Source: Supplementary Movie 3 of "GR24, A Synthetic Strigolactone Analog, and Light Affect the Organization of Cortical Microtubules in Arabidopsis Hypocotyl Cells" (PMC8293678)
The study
The authors grow wild-type (Col-0) and strigolactone-insensitive max2-1 Arabidopsis seedlings in light/dark cycles or in constant darkness, with a synthetic strigolactone (GR24), an inhibitor of strigolactone synthesis (TIS108) or solvent alone, and examine hypocotyl growth and cortical microtubules.

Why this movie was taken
It is one of a set of time series, one per genotype and treatment, used to make kymographs of microtubule ends. It shows epidermal cells in the middle part of the hypocotyl of a living, dark-grown (etiolated) Col-0 seedling, about 4 days old, grown on medium with 25 µM GR24. Green is GFP-MBD, a marker that binds microtubules. Single panel, structured illumination microscopy. The printed clock runs from 0 to 299 s; the file has 20 frames, so about 16 s apart if evenly spaced (the paper gives about 0.4 frames per second for acquisition, so the file may be subsampled). Scale bar 10 µm.

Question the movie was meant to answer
How do individual or bundled cortical microtubules behave over time, at their ends and along their length, in cells grown with 25 µM GR24?

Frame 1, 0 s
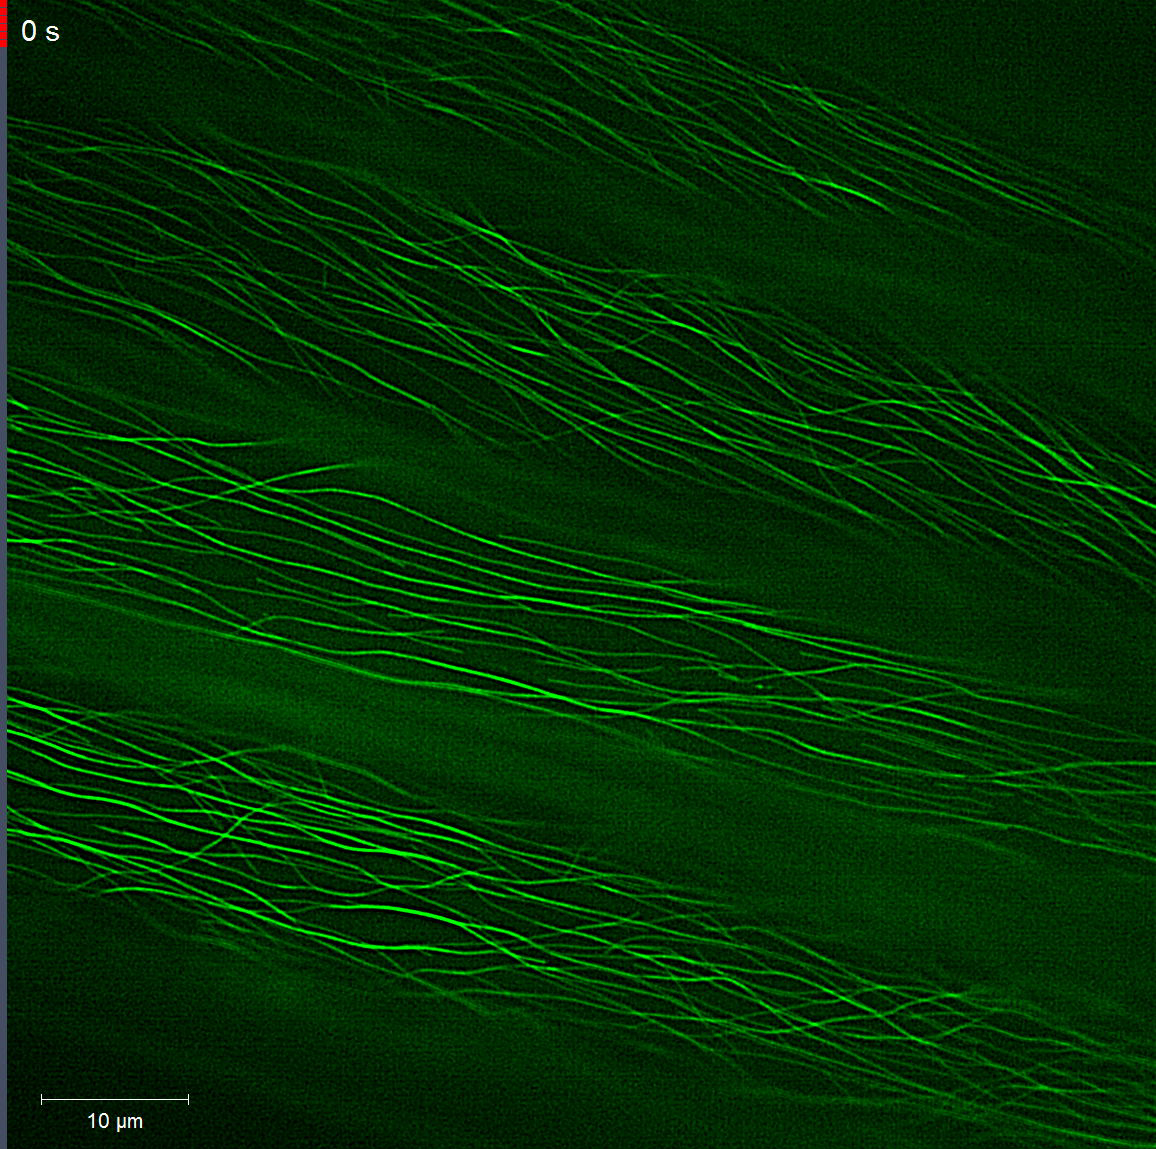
Each cell in this hypocotyl epidermis carries a cortical array: microtubules held against the plasma membrane, without a centrosome. In plant cells generally, new microtubules arise mostly on existing ones, plus ends alternate between growth and shrinkage, minus ends freed by severing slowly lose subunits, and shallow encounters favour bundling. The array guides cellulose synthases, so its orientation biases the direction in which the wall can yield: transverse arrays typically accompany rapid elongation, longitudinal ones slower growth. GFP-MBD labels the whole polymer lattice, so a filament's tip shows where polymer ends, and brighter lines probably contain several microtubules. The series asks how those ends and bundles behave in cells grown with GR24, which has been present throughout growth rather than added now.

At the start, parts of about four neighbouring cells show dense arrays running mostly longitudinally to obliquely, judging the cell axis from the elongated bands; the gaps are probably where the cortex curves out of focus. Many microtubules run side by side for over 10 µm, some as bright probable bundles, while a few cross the main direction, notably in the lowest cell. This suggests an ordered, heavily polymerised array not set for maximal elongation, but one frame cannot show its stability or GR24's contribution.

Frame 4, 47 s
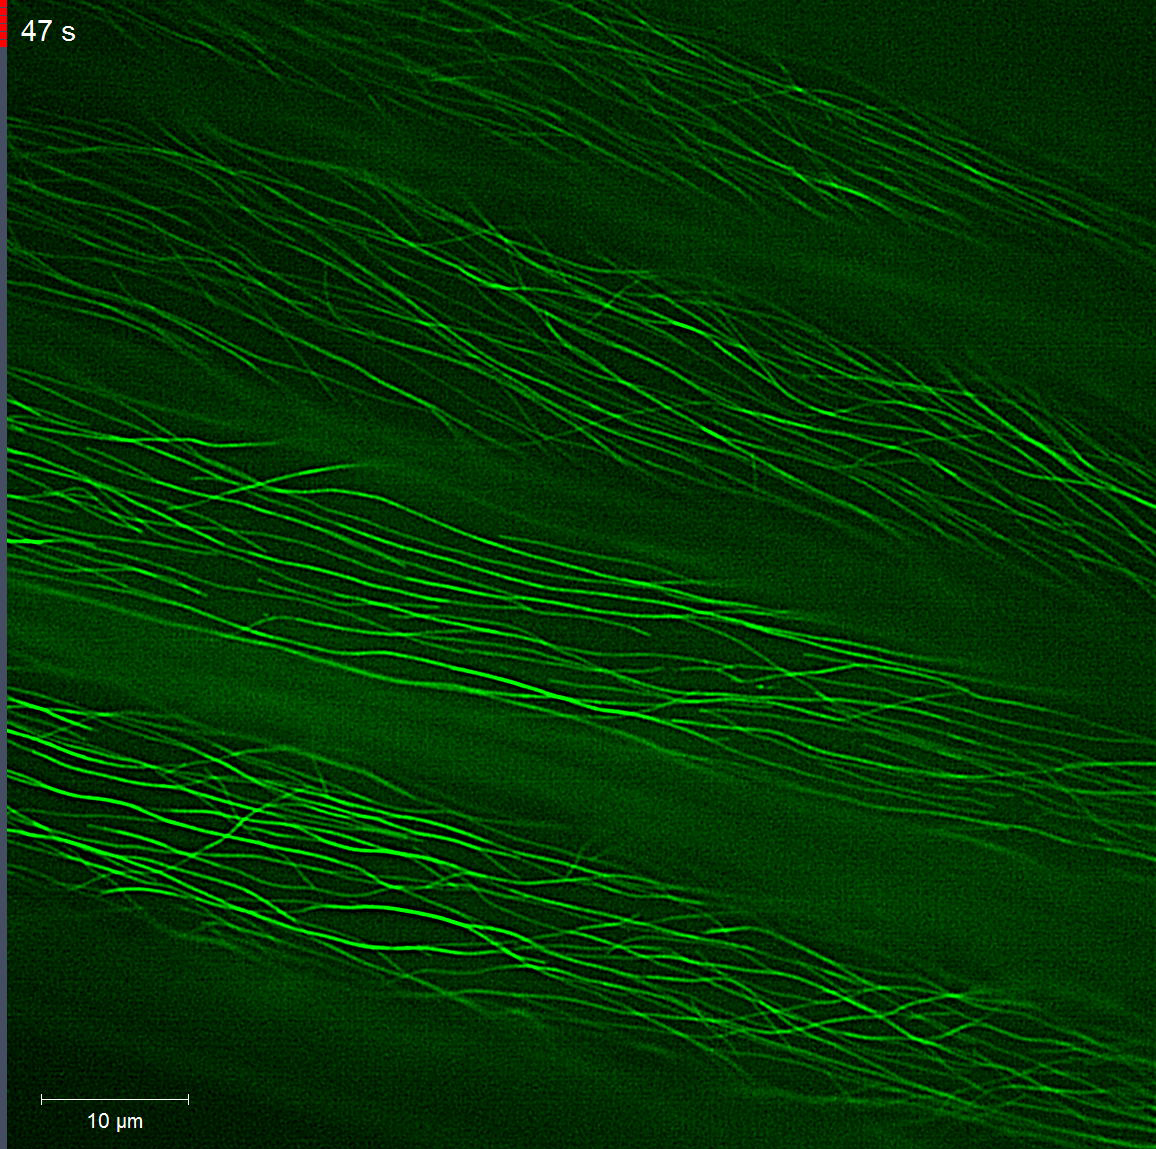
The arrays are remodelling one microtubule at a time while their overall layout holds. Most long bundles keep their paths, including the lens-shaped pair and the oblique crossing bundle in the lowest cell, so over 47 s the lattices seem anchored to the plasma membrane and turnover is concentrated at ends.

Near the third cell's upper edge, an oblique bundle that lay across its neighbours at 0 s loses about 9 µm from its lower end by 31 s, most of it within the first 16 s at roughly 20 µm/min. Loss at that speed fits a plus end in catastrophe rather than slow minus-end loss, though polarity is unknown. By 47 s the end has stopped and regained about 1 µm, as in a rescue.

In the second cell, a short, steeply angled microtubule lengthens from about 1 µm to nearly 4 µm by 31 s, and another appears farther along. Both probably reflect nucleation on existing microtubules followed by plus-end growth. Despite GR24, polymer is therefore still being added and removed, but without an untreated comparison its effect on rates is unknown.

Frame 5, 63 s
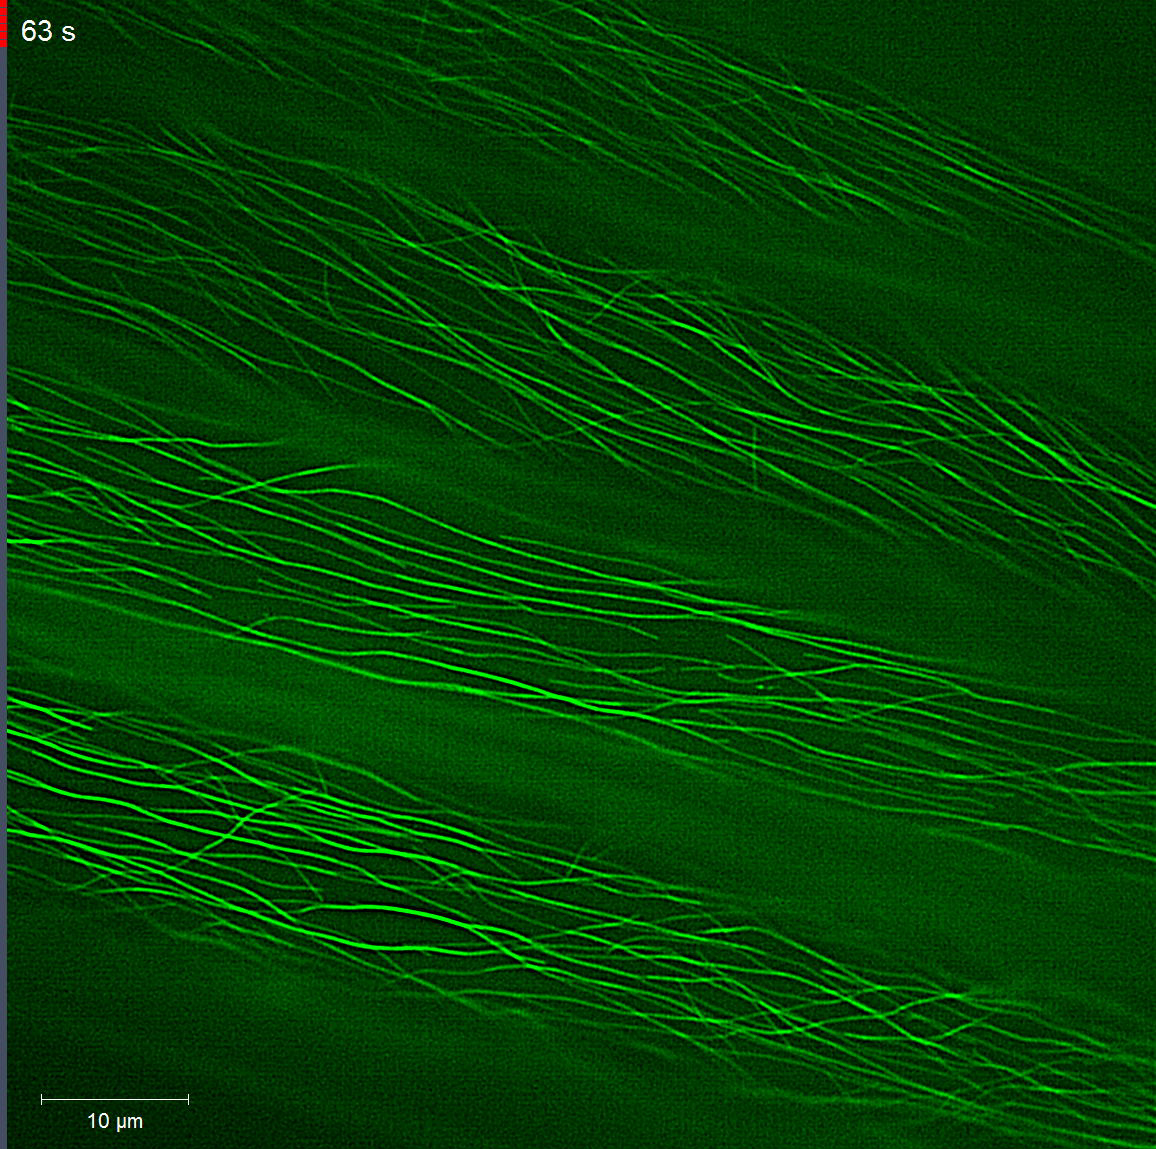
The arrays keep turning over mainly at filament ends, and growth and loss now run side by side within one cell. In the lowest cell, a thin microtubule slanting across the bundles above the lens-shaped pair advances by about 1 µm in 16 s. That is roughly 4 µm/min, within the range known for plus-end growth in other plant cortical arrays. In the second cell, the steep microtubule noted earlier lengthens by about 2 µm and crosses its neighbours without visibly bending into them. Such steep crossings are where katanin can later sever, but no cut is visible.

Meanwhile, a bright bundle stretch at the lower edge of the lowest cell dims while a thinner line remains. Probably one member depolymerised and left its partners, though a slight focus shift could contribute. Most other bundles hold their paths, so members can apparently turn over while the shared track, and the array's orientation, persists.

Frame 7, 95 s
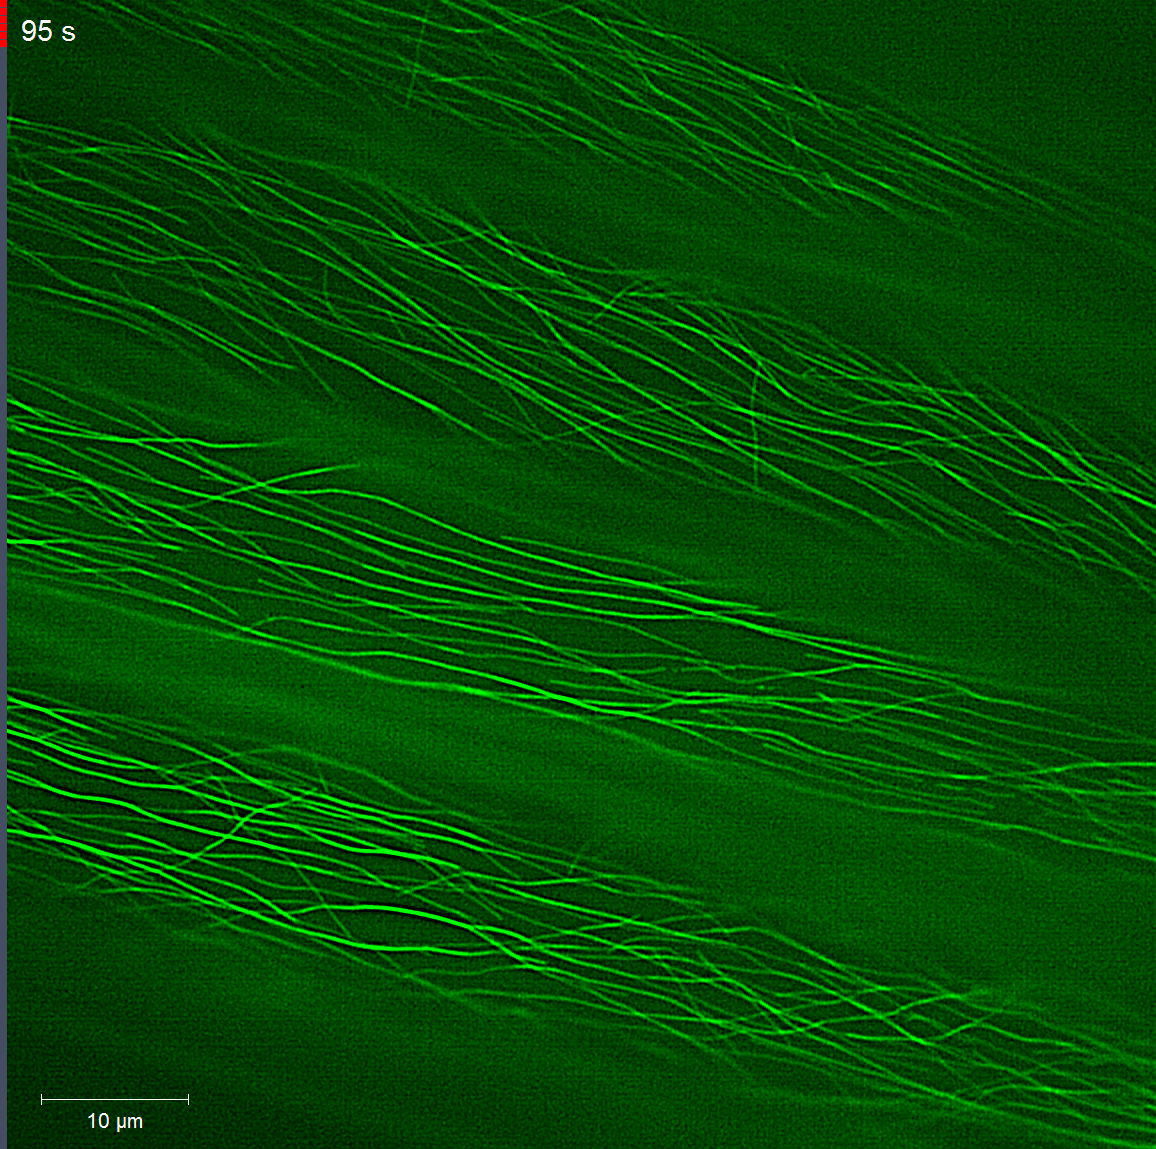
The array is extending several microtubules at once, each from a single end, while the bundles they cross stay in place. In the second cell, the steep microtubule gains roughly 4 µm at its upper end while its lower end barely moves. That asymmetry fits a growing plus end and a minus end still held at its nucleation site, though GFP-MBD does not show polarity. In the lowest cell, the thin slanting microtubule advances about 3 µm in 32 s, or 5–6 µm/min, and crosses the upper member of the lens-shaped pair. A steep microtubule in the top cell also lengthens clearly.

These steep encounters end in crossovers rather than bundling or visible collapse, and the new crossings are not cut within this interval. In the third cell, a shallower microtubule grows about 2 µm roughly parallel to its neighbours, which reinforces the prevailing alignment. Growth therefore continues in GR24-grown cells, adding both aligned and discordant polymer, but these few ends cannot show whether GR24 alters the rate.

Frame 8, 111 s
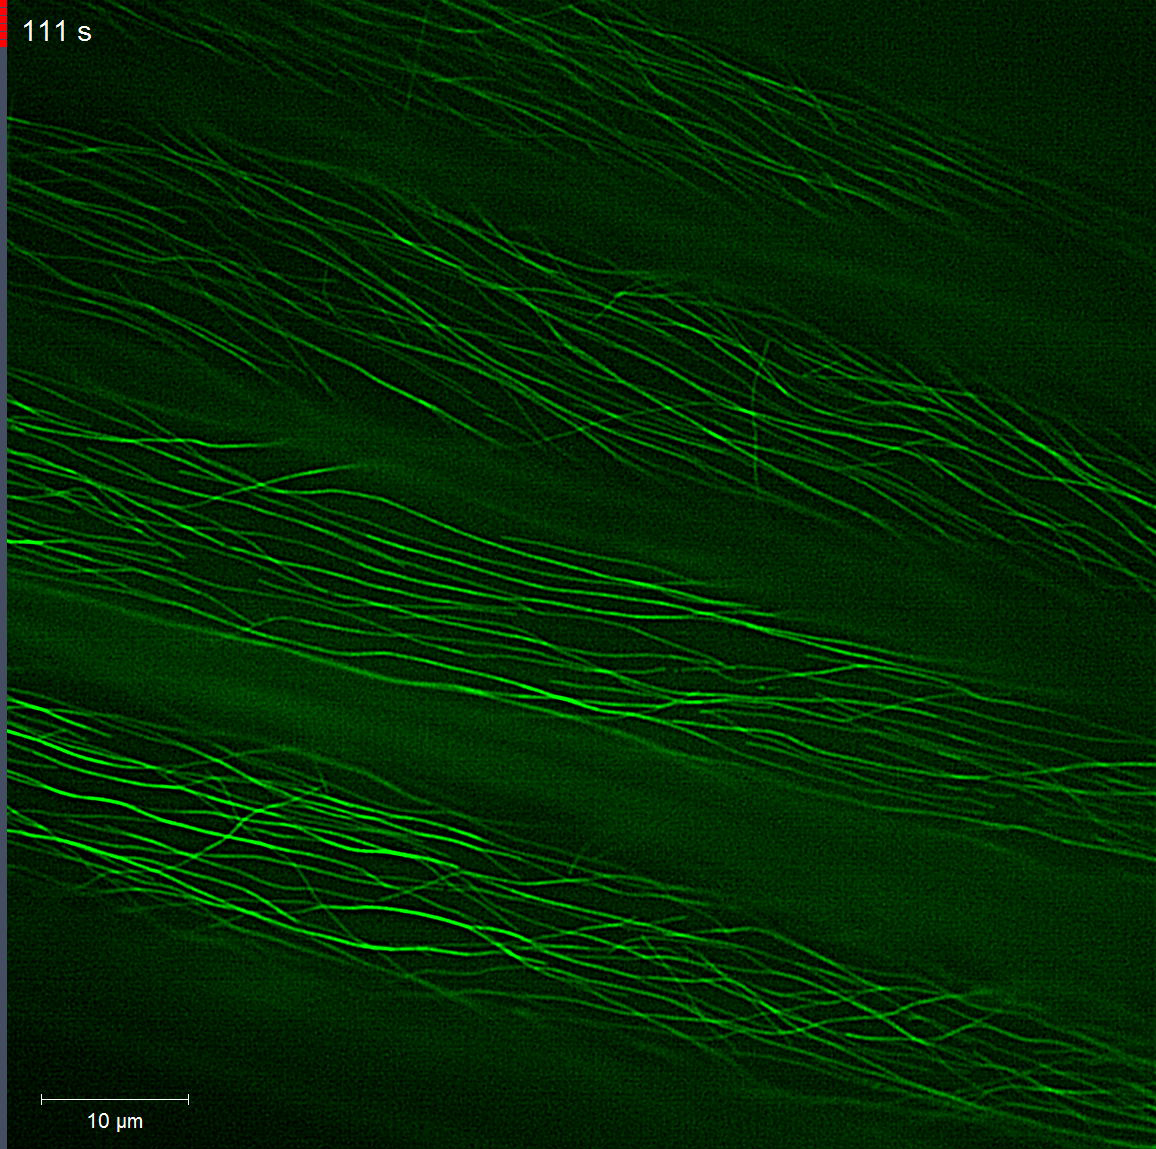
The array keeps growing at individual ends, and some of those ends now reach neighbouring bundles. In the lowest cell, the thin slanting microtubule gains about 1 µm and meets the lower member of the lens-shaped pair. A faint line already lay beyond that bundle, so the continuous slant now visible may be two microtubules rather than one that has crossed. In the third cell, an oblique microtubule closes a gap of about 1 µm to the bundle below it, a contact that could lead to bundling, crossover or collapse.

In the second cell, the steep microtubule gains another 1–2 µm at its upper end and curves near the tip, while its lower end stays put. Its path is probably being redirected by attachment at the cortex or by a neighbour.

The frame is dimmer overall, so fainter bundles do not by themselves show depolymerisation. I see no clear severing, and the main bundles still set the array's direction.

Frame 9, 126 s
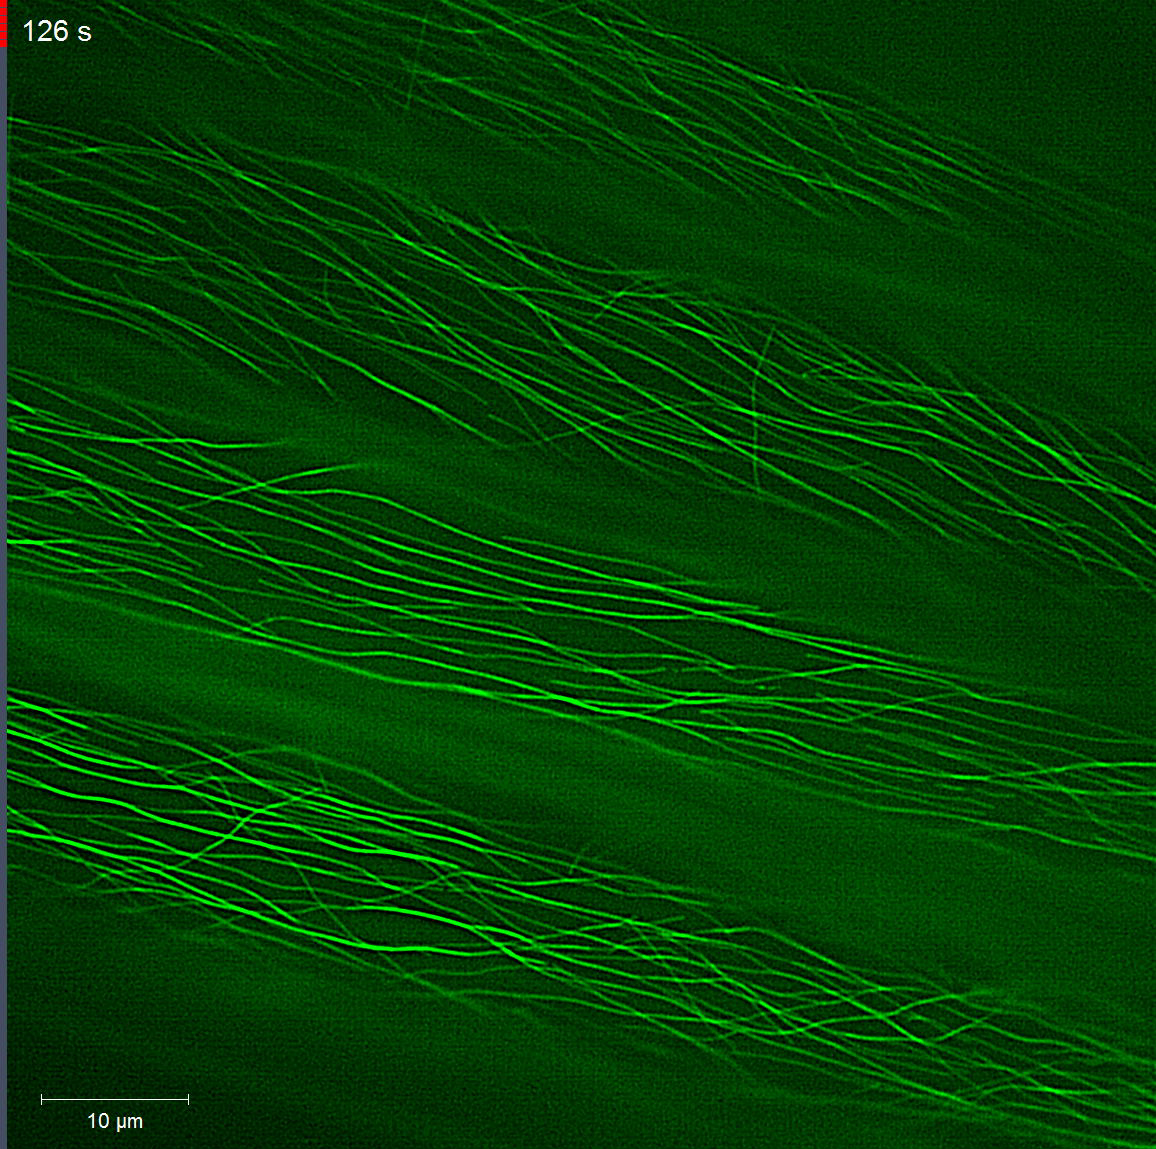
The array keeps turning over at its ends, with gains and losses small enough to leave its layout unchanged. In the second cell, the steep microtubule adds about 1 µm at its curved upper end while its lower end stays put. That is about 4 µm/min, slower than earlier, though over 15 s this could be ordinary variation in plus-end growth. In the third cell, two neighbouring shallow ends each advance by about 1.5 µm, or 6 µm/min. In the lowest cell, a bright line at the upper edge loses 1–2 µm of its bright stretch, while a thin filament on the same track extends about 2 µm farther. Members of one bundle therefore appear to shrink and grow side by side.

The recent contacts have not triggered visible collapse. The third cell's oblique microtubule still touches the bundle below, and no tip emerges beyond it. It has either paused or joined the bundle, which its fairly shallow angle would favour. The lowest cell's slant persists across both members of the lens-shaped pair, with no visible cut. General brightening here is not evidence of added polymer.

